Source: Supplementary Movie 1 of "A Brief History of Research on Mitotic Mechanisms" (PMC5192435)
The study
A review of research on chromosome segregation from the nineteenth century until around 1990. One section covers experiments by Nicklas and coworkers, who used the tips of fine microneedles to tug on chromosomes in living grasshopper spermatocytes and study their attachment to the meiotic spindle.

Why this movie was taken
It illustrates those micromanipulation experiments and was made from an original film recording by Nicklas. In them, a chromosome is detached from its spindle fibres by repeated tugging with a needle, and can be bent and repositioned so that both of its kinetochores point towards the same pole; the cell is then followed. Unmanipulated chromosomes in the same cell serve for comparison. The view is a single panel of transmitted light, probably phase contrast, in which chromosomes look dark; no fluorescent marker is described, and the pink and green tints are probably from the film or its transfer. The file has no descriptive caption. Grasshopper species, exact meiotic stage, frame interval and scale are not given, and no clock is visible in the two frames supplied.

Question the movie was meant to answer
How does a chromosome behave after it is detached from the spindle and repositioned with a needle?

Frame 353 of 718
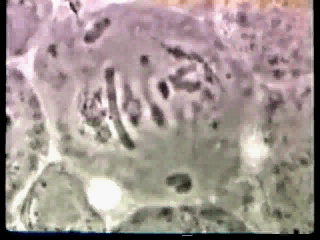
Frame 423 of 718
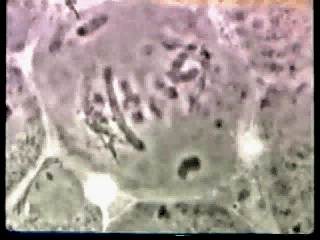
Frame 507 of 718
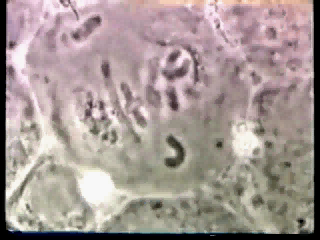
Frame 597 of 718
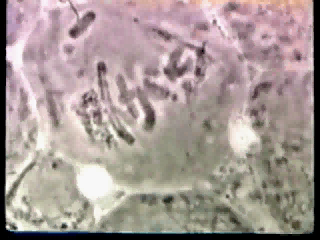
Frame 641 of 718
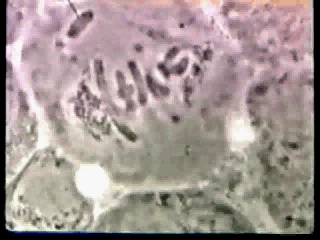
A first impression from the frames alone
One granule may cross the whole metaphase spindle, entering the row from the far-pole side and leaving toward the near pole. Seen: a round granule on the far-pole side approaches the row (353-389) and reaches a dark body there (410-430). That body stays unusually dark (451-491) and then resolves into separate spots (507-512). A round granule next sits just on the near-pole side of the row (532-553, 614-655) and later lies farther out. The notes treat the arrival and the departure separately; the positions are continuous enough that they could be one track. Inference: one granule would move away from one pole and toward the other without reversing. Poleward transport confined to each half-spindle would not predict this. Transport along microtubules that cross the equator, or microtubule flow from the opposite pole, could. Identity is uncertain through the overlap at the row.

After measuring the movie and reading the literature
Granule turns back at row, may recross it
In one old film of a dividing grasshopper sperm-forming cell, a dark granule just past the row of chromosomes goes back into the row instead of leaving as proposed, and it may come out on the other side, although it nearly fades from view on the way.

What went against the finding comes first. The proposed path has one granule approach the chromosome row from the far-pole side, pass through and leave toward the near pole. The granule that emerges on the near-pole side does not leave: it goes back into the row between frames 553 and 577. The speck that does leave toward the near pole is already present at 583-587, beside the row, while the faint continuation of the first is still visible elsewhere. The non-reversing track, and the mechanism drawn from it, are therefore not supported.

Parts of the observation are real. One granule tracks without a break from 245 to 425 toward the row. At the row its identity is lost: at 409-425 it coexists with a second dark spot, fading as that one darkens while a third granule comes into view. This suggests a focus or depth change. Its extrapolated path does meet the emerging granule within about 5 px at frame 497, so the two may still be one.

After the return, a faint spot continues through the row and a dark granule appears on the far-pole side at 601-605, then moves to the far pole. If they are one object, a granule reversed and crossed the row in projection. That is one probable crossing among four tracked granules, in one cell and one movie.

This link is weak. At one setting a spot is found in 14 of 14 decoded frames, but across 12 tracker settings the link survives in only 6 forward and 6 backward. It fails at every setting using the filter closest to the granule's size. Contrast nearly disappears at 591-593, the path bends sideways, and another faint spot lies where the far-side granule appears. In its favour, chance chains rarely travel so far: 1 independent other case in 796 and 1 among 471 low-contrast chains. I put the link at about 60%.

The cause is untested. The returning manipulated chromosome lies beside the granule when it turns and may have started the motion. A single focal plane cannot show whether the path lies inside the spindle.

The source paper uses the movie for chromosome reattachment and does not mention granules; four figures were opened and none shows this experiment. The nearest opened paper reports tethered chromosome-arm fragments crossing the equator in anaphase crane-fly spermatocytes. The older grasshopper micromanipulation literature was not reachable and may already describe such granules. The original film with focus records would be the next step.

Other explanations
1. First reader's single non-reversing track. For: A's extrapolation comes within about 5 px of the emerging spot at 497. Against: B goes back at 553-577 and C is seen at the same time as B's continuation. Under 5%.

2. A and B are the same granule, whatever happens later. For: extrapolation and the darker body while A is missing. Against: A and the second spot coexist at 409-425. About 40%. A full round trip also needs B to be U: about 25%.

3. A and B are different granules exchanged by focus. For: crossed contrast changes, R appearing at the same time. Against: no clear later reappearance of A. About 60%.

4. U is not B but an object coming into focus on the far side, possibly the faint spot P at (149,73). For: P is present at 541-597 and is absorbed as U darkens; the link fails in 6 of 12 settings. Against: P and the moving spot are separate maxima at 593-597. About 40%.

5. Drift or video artefact. The droplet moves a few pixels while B to U moves about 100 px axially (172 to 71), and the jumps at 609-611 and 643 come after the far-side spot appears. Rejected as cause of the motion; focus change remains a cause of the contrast dip.

6. B carried back by the returning manipulated chromosome. From 549 to 577 the chromosome's thresholded centroid moved about (-7,-10) and B about (-7,-21); the chromosome's area shrank, so this is rough. B's return could be started by it. Not excluded.

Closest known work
Nearest opened: PMC8218814, which reports chromosome-arm fragments crossing the equator to their partners in anaphase crane-fly spermatocytes through tethers, not microtubules. Same: an object without a kinetochore crosses the equator in an insect spermatocyte. Different: tethered chromatin in anaphase, not a granule before anaphase. The passages returned did not mention granules.

PMC5372008 (opened): review citing LaFountain 2001 on poleward motion of acentric fragments by flux in crane-fly spermatocytes. Different: chromatin, and no crossing or reversal in the passages read.

PMC2664963 (opened): DNA beads in mouse eggs move together to one pole, needing dynein. Different: spindle-organising beads in anaphase.

PMC2654139 (opened): grasshopper spermatocytes, mitochondria displaced by microtubules of collapsed spindles; no granule crossing found. PMC6066604 (opened): no match for granule or particle.

From memory, untested: Nicklas and Koch 1972 on polarized motions within the grasshopper spindle may describe granule transport in this very material; search did not find it. Left as possibly new: a reversal with equator crossing by one granule, on one uncertain link.

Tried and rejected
Sheets of all decoded frames 371-661; forward and backward LoG tracking; kymographs; lobe separation in the dark body (unresolved); integrated darkness (phase contrast is not additive, suggestive only); extrapolation over both gaps; two chance controls; 12-setting robustness test (half fail); radius comparison (confounded by focus); thresholded chromosome centroid (area shrinks, rough). Early tracking from a wrong start failed and was redone for 75-123 only. Only every second frame was decoded. Not possible: physical speed, depth, motor or flux tests, replication in another movie. Ten literature searches found no equator-crossing granule.

